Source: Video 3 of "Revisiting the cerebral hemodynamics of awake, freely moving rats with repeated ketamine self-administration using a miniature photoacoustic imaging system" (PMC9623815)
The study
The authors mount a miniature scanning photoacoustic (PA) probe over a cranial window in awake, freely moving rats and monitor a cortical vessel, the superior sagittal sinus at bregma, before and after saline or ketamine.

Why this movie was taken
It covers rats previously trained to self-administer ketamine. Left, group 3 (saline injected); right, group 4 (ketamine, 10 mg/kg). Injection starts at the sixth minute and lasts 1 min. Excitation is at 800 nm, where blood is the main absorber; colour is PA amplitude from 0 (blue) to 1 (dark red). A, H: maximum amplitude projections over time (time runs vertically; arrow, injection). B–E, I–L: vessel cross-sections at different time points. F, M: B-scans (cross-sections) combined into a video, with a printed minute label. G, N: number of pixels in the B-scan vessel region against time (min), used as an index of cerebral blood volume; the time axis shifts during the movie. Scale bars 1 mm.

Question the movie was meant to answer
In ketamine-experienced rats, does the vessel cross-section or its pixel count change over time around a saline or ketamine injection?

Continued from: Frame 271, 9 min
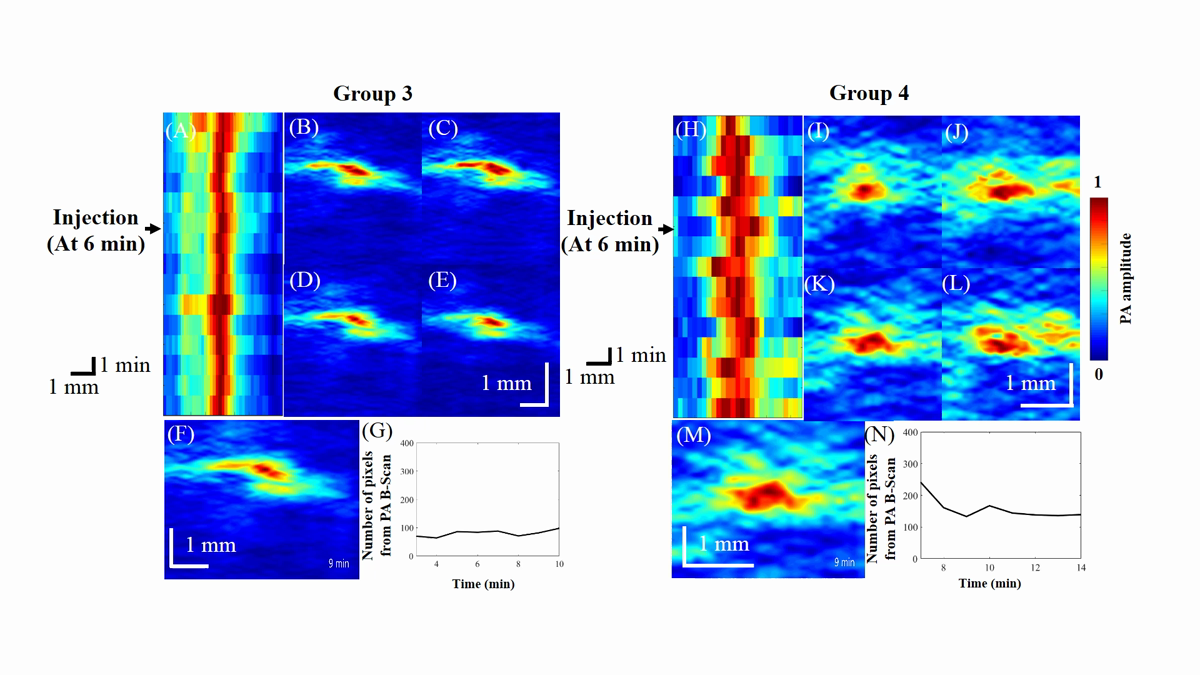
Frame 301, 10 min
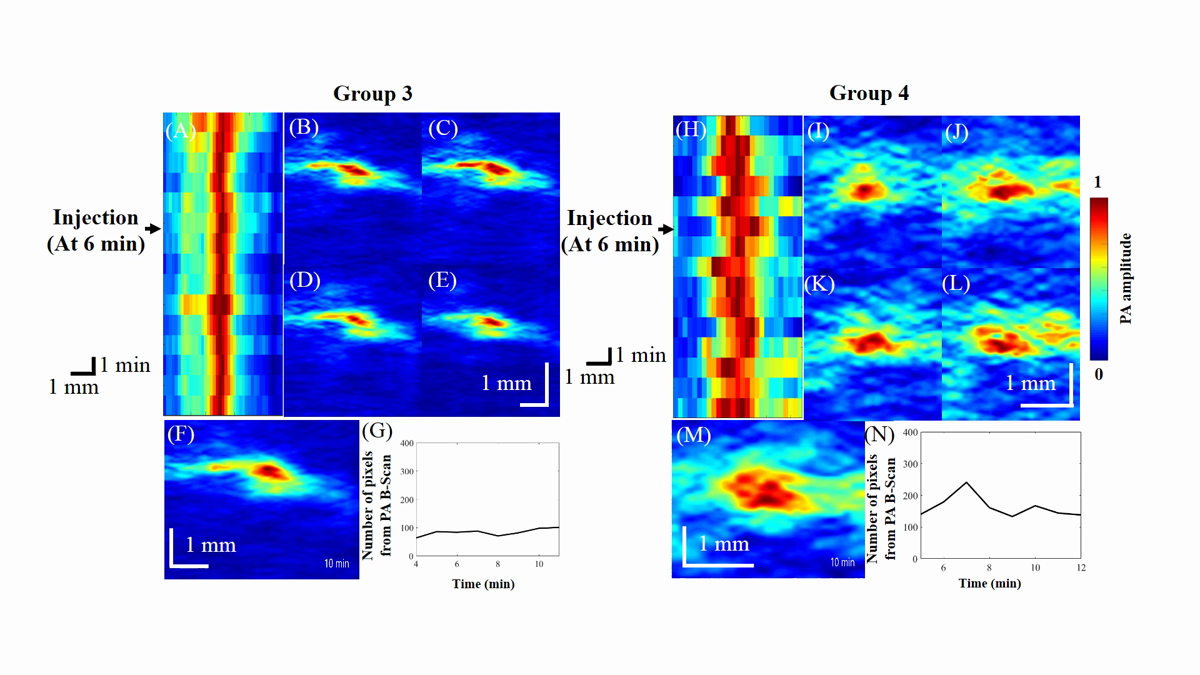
Three minutes after injection ended, the ketamine rat's section expands again, so its decline was not a simple return to rest. Its small core swells into a rounder, lobed patch with weaker arms at its sides, the area above 60% of the peak rises from about 0.8 to 1.05 mm², and the count rises from about 133 to 167. That exceeds the minute-4 and minute-5 values of about 100 and 140 but remains well below the peak near 240.

In the saline rat, the core thickens and merges more closely with the deeper lobe, while absorption along the possible tributary weakens, so the section as a whole hardly changes in area. The count nevertheless climbs from about 83 to 98, and needs no drug to do so.

Greater inflow or raised venous pressure from movement or breathing could passively fill either sinus, though a shifted imaging plane remains possible. A second ketamine-driven phase cannot be excluded, since this falls where ketamine's blood-volume response peaked in other awake rats (PMC10828511), but the plotted count falls to about 145 by minute 11 and 138 by minute 12, which fits a brief fluctuation better than the sustained rise seen there.

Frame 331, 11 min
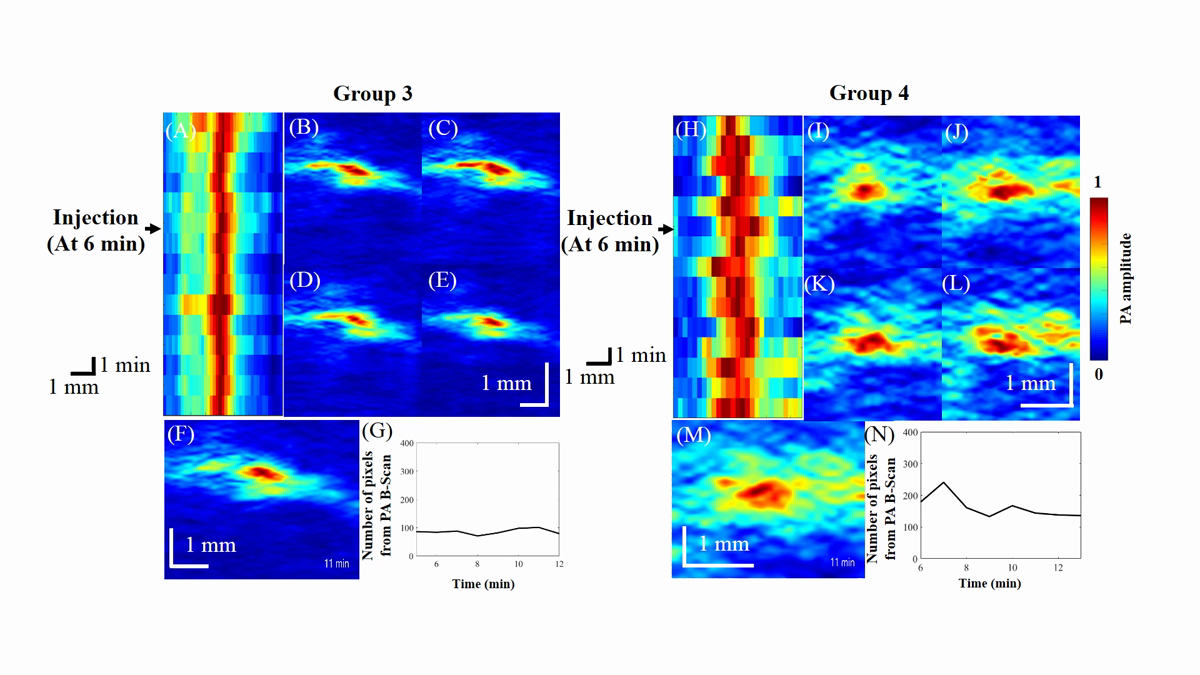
Four minutes after injection ended, the ketamine rat's sinus loses much of the strongly absorbing core it regained at minute 10, supporting a brief fluctuation over a second drug-driven phase. Its lobed core contracts to about half its area as the count falls from about 167 to 145, close to its minute-5 value. Weaker signal nevertheless spreads more widely above and beside it, and even the deep background looks stronger. A weaker vessel peak, which raises everything else when the section is scaled, explains that better than filling of small neighbouring veins, though a shifted imaging plane may contribute.

In the saline rat, the possible tributary fades to a weak patch separated from the core, while the deeper lobe becomes more distinct, and the section shrinks by about a third. Its count stays near 100, so a steady count can hide a changed cross-section. Blood may have been redistributed between branches, or the imaging plane may have moved. The next plotted value, about 80 at minute 12, again shows no lasting filling after saline.

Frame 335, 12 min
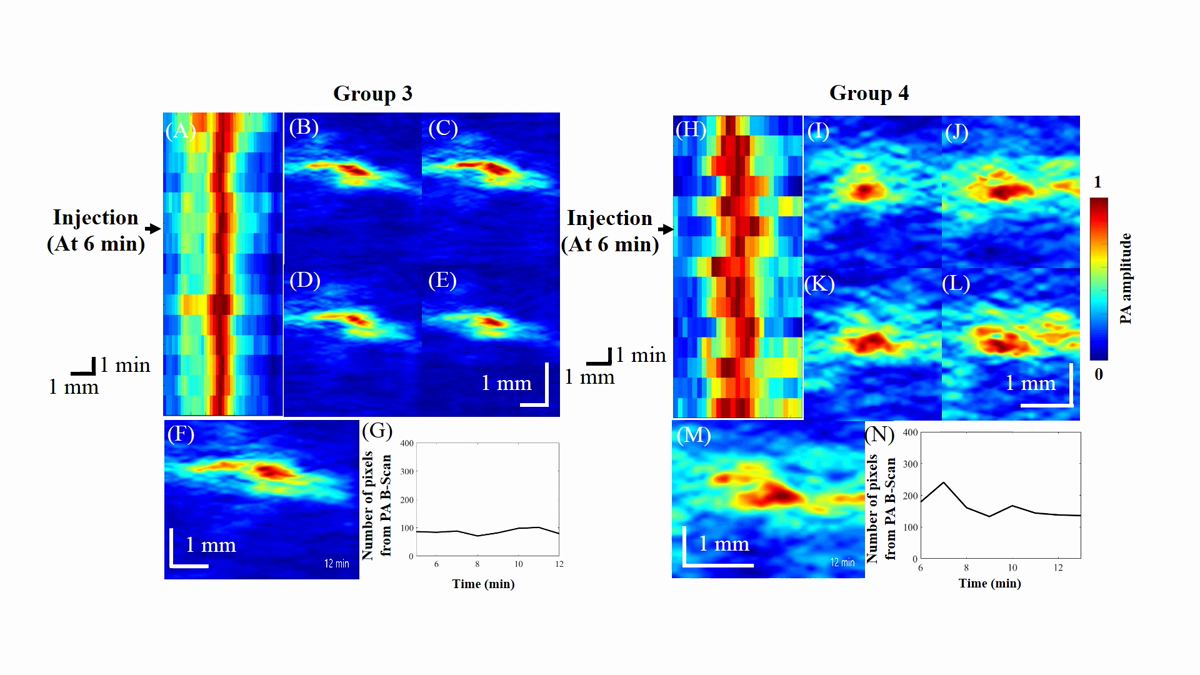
Five minutes after injection ended, both sinuses again show strong signal in side channels, in the saline rat as well as the ketamine rat, so this needs no drug. In the saline rat, the possible tributary regains strong absorption and nearly rejoins the core, while the deeper lobe stretches into a longer, weak band. Its return within a minute suggests the imaging plane moved along a fixed branch, rather than the redistribution of blood I considered at minute 11, though a brief change in venous filling remains possible.

In the ketamine rat, the core becomes wedge-shaped, the small patch already present beside it strengthens above and to that side, and an arm strengthens on the opposite side. Yet its count slips from about 145 to 138, while saline's falls from about 100 to 80 although its section nearly doubles in area. Both counts therefore drop as the sections look more branched, so the index misses much of this shape change. Neither rat shows sustained filling by this measure.

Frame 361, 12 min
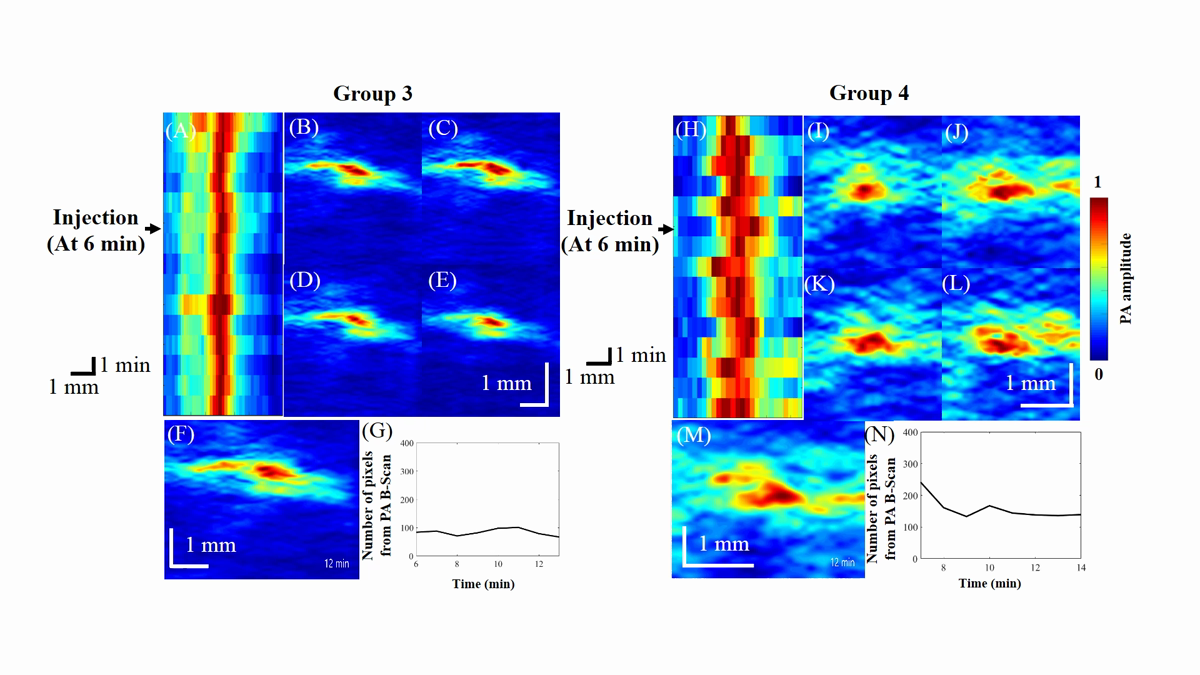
Neither sinus visibly changes: both live cross-sections still show the minute-12 sample, and only the counts advance, to values the plots have shown before.

The ketamine rat's count holds at about 136–139 from minutes 12 to 14, five to seven minutes after the injection ended. This plateau lies within the two values plotted before injection, about 100 and 140, and is much steadier than the surge and rebound before it. Inflow and drainage may now be balanced, probably with less disturbance from arousal or movement. In other awake rats, this dose of ketamine still raised cerebral blood volume at this time (PMC10828511), so a blunted vascular response after repeated exposure remains possible, but a ketamine-naive rat would be needed to test it. The count's insensitivity to side branches could also hide changes in filling.

The saline rat's count slips from about 80 to 67 at minute 13, close to its earlier lows of about 65–72, so this looks like ordinary fluctuation rather than a delayed response.

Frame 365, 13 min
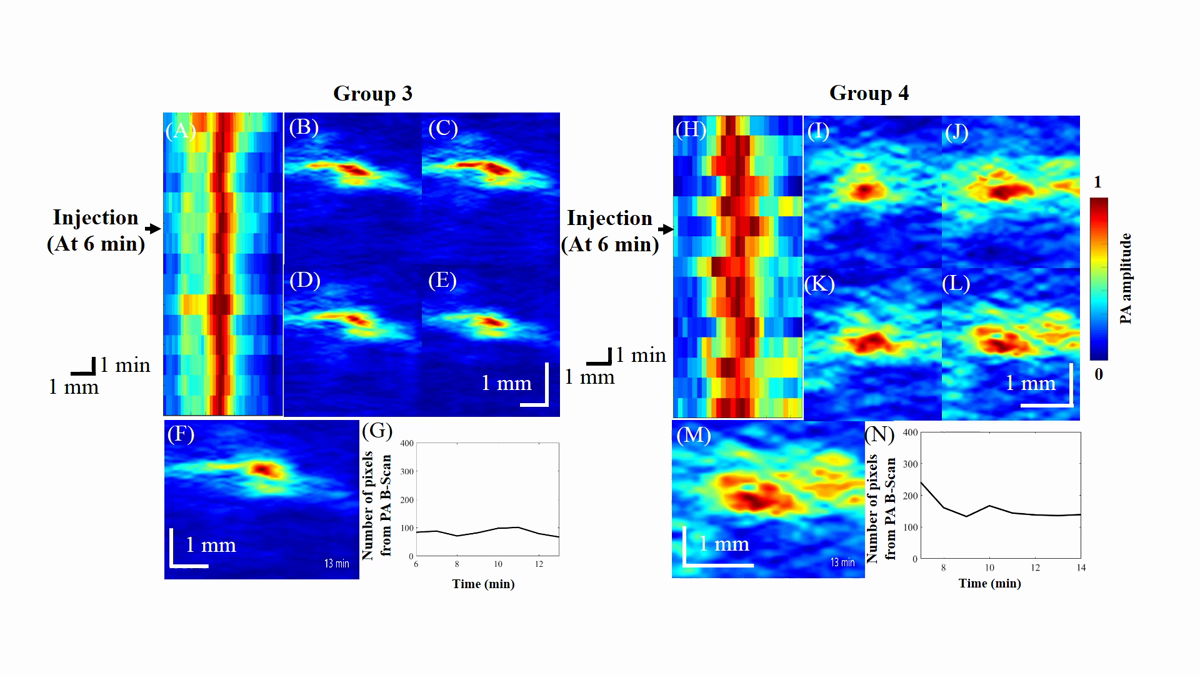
Six minutes after injection ended, the ketamine rat's sinus region is still changing shape, although its count barely moves. Its wedge-shaped core becomes a broader, lobed patch that joins the signal previously separate above it, and moderate absorption spreads through a wide branching region to one side. The area above 60% of the peak rises from about 1.0 to 1.4 mm², as large as at minute 7, yet the count stays near 136–138 where it was then near 240. Similar sections can thus carry very different counts in this rat. Blood may be entering neighbouring veins, but noise or an imaging plane shifted toward a junction could produce the same picture. This weakens my suggestion that the plateau reflects balanced flow with less disturbance: the count is steady, but the sampled section is not.

In the saline rat, image and count agree. The core becomes rounder and more compact, the possible tributary loses its strong absorption, and the deeper lobe shortens as the count falls from about 80 to 67. Less venous filling in the sampled section would fit, and similar lows occurred before, so no delayed saline effect is needed.

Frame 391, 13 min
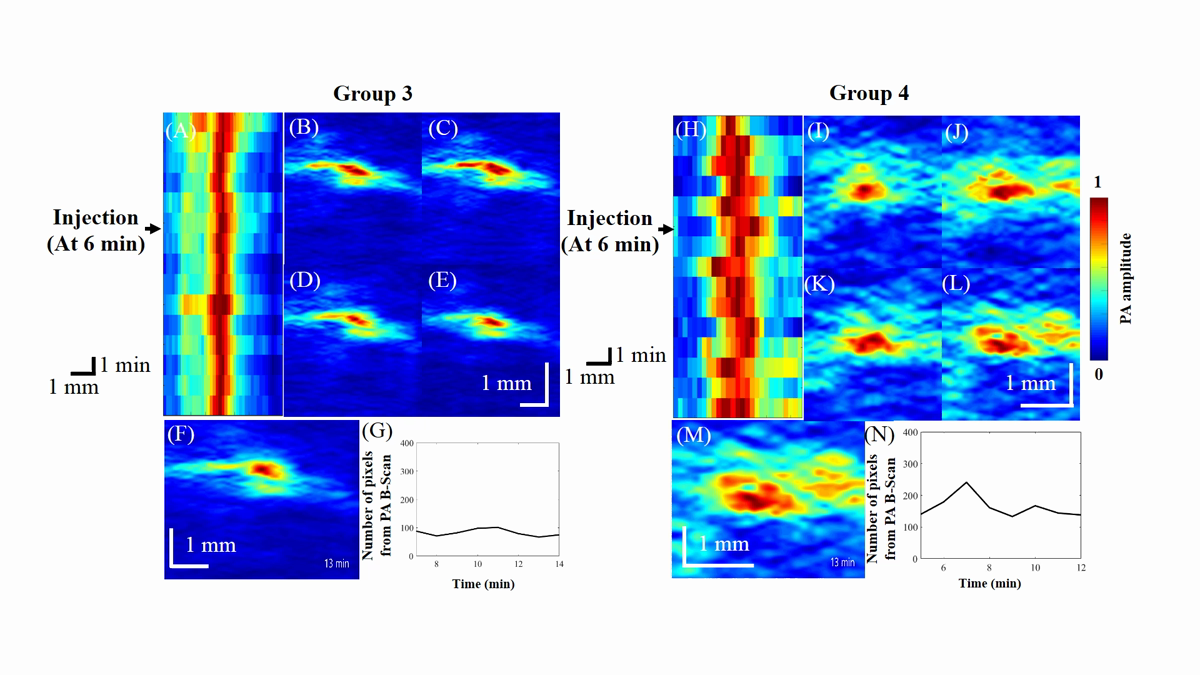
Neither sinus visibly changes: both live cross-sections still show the minute-13 sample. The saline rat's count recovers from about 67 to 75 by minute 14, a value already seen in an earlier pass of the plot, so its venous blood signal remains within ordinary fluctuation seven minutes after the injection ended. The ketamine rat's trace only replays earlier minutes, with the same brief peak near 240 and return to about 138, and adds no evidence of a delayed response.

The ketamine rat's last still cross-section matches this minute-13 sample; the saline rat's does not, its core being flatter and its deeper lobe more distinct than in the live section. The ketamine still looks broader and more branched than the first, which could suggest late venous filling. The count of about 136 at that minute does not support a clear increase, and a shifted imaging plane or neighbouring veins could explain the shape. One late section is therefore weak evidence that ketamine dilated the sinus, and the last stills of the two rats are not a same-minute comparison.

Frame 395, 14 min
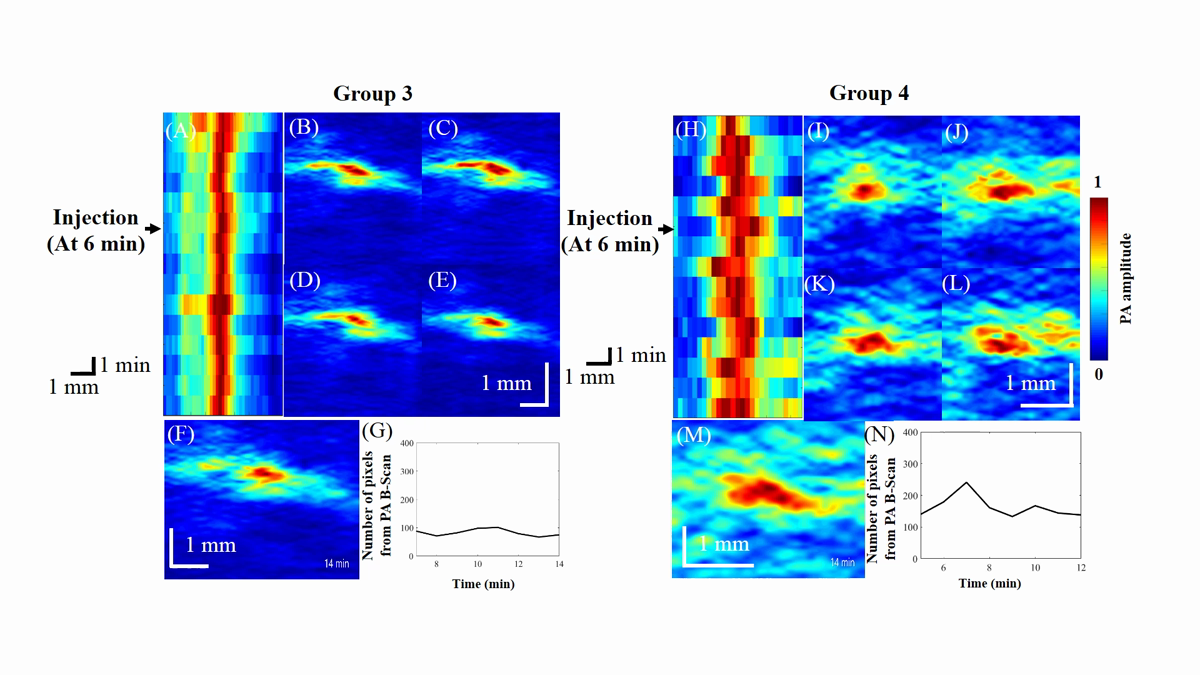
Seven minutes after injection ended, the ketamine rat's sinus loses the branched form it had at minute 13, so that late broadening was not lasting venous filling. Its lobed patches merge into one continuous, strongly absorbing core with an oblique tail, while the wide branching region beside it weakens. The area above 60% of the peak returns from about 1.4 to 1.0 mm², but the plotted count, about 136–139 over these minutes in the earlier pass, hardly registers this. Blood may have drained from neighbouring veins, but an imaging plane moving off a junction explains the loss of branches at least as well.

In the saline rat, the core becomes more irregular and slightly more extended, the possible tributary is reduced to a separate moderate patch, and weak signal spreads around and beyond the deeper lobe. The count rises slightly too, from about 67 to 75. Because each section is scaled to its own peak, a weaker core signal would make the surround look stronger, so this spread need not mean more blood. Neither rat shows sustained filling.

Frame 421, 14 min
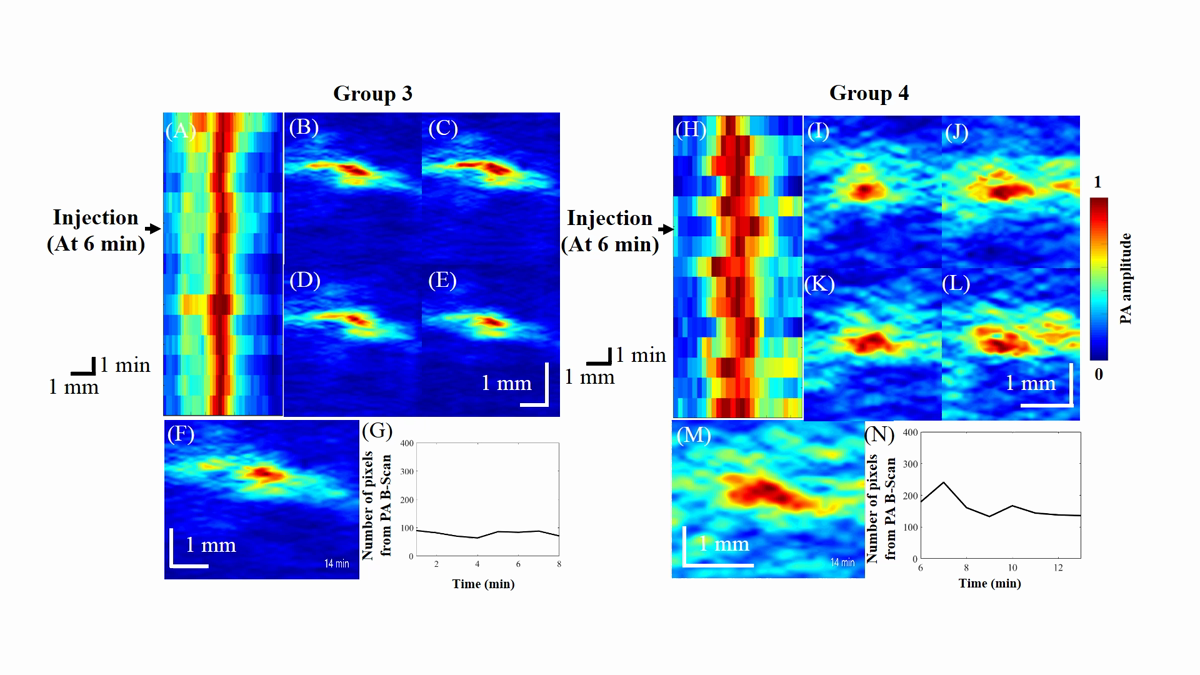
Neither sinus visibly changes: both live cross-sections still show the minute-14 sample, and the counts only replay earlier values, so there is no new evidence of a vascular response.

The replayed saline trace puts the injection in context. This rat's count fell from about 90 at minute 1 to 65 at minute 4 with no injection, a larger drop than the one from about 88 to 70 between minutes 7 and 8. Spontaneous changes in venous filling or sampling are therefore enough to explain the post-saline dip.

The ketamine rat's count again reaches about 136 at minute 13, well below its value near 180 as injection began. That start was already elevated, and minutes 4 and 5 gave only about 100 and 140, so this looks like a return toward baseline rather than venous emptying caused by the drug. A blunted response after repeated exposure remains a guess from this one rat.

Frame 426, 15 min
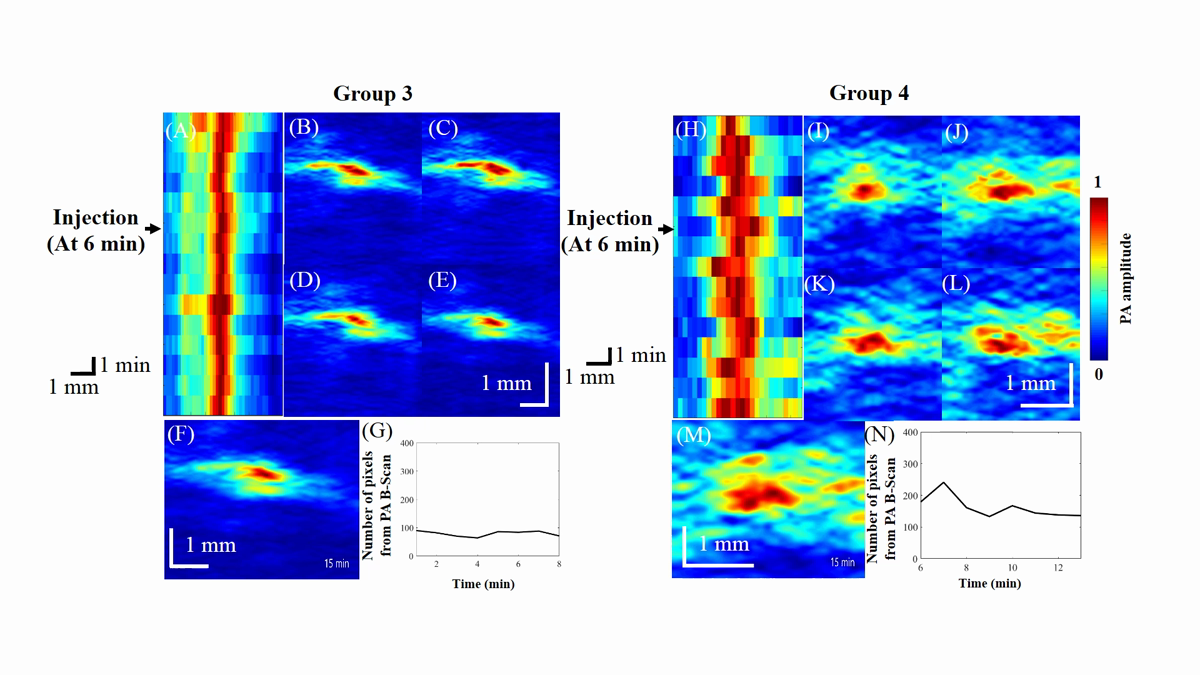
Eight minutes after injection ended, the ketamine rat's sinus region breaks up again instead of settling into the single core of minute 14. The oblique tail disappears, the core becomes lobed, and separate patches of absorbing blood appear above and to one side. Side branches were also prominent at minute 13 and weaker at minute 14, so this repeated gain and loss argues against progressive ketamine-driven dilation. The imaging plane probably moves across fixed tributaries, although posture- or breathing-related pressure changes could briefly fill them.

In the saline rat, the core becomes smoother, a weak continuous band reconnects it with the possible tributary, and the deeper lobe strengthens while the diffuse signal beyond it recedes. That supports treating the minute-14 spread as a transient sampling or scaling effect rather than extra blood.

Neither plot advances or gives a count for minute 15, so these shapes cannot be translated into a blood-volume change.

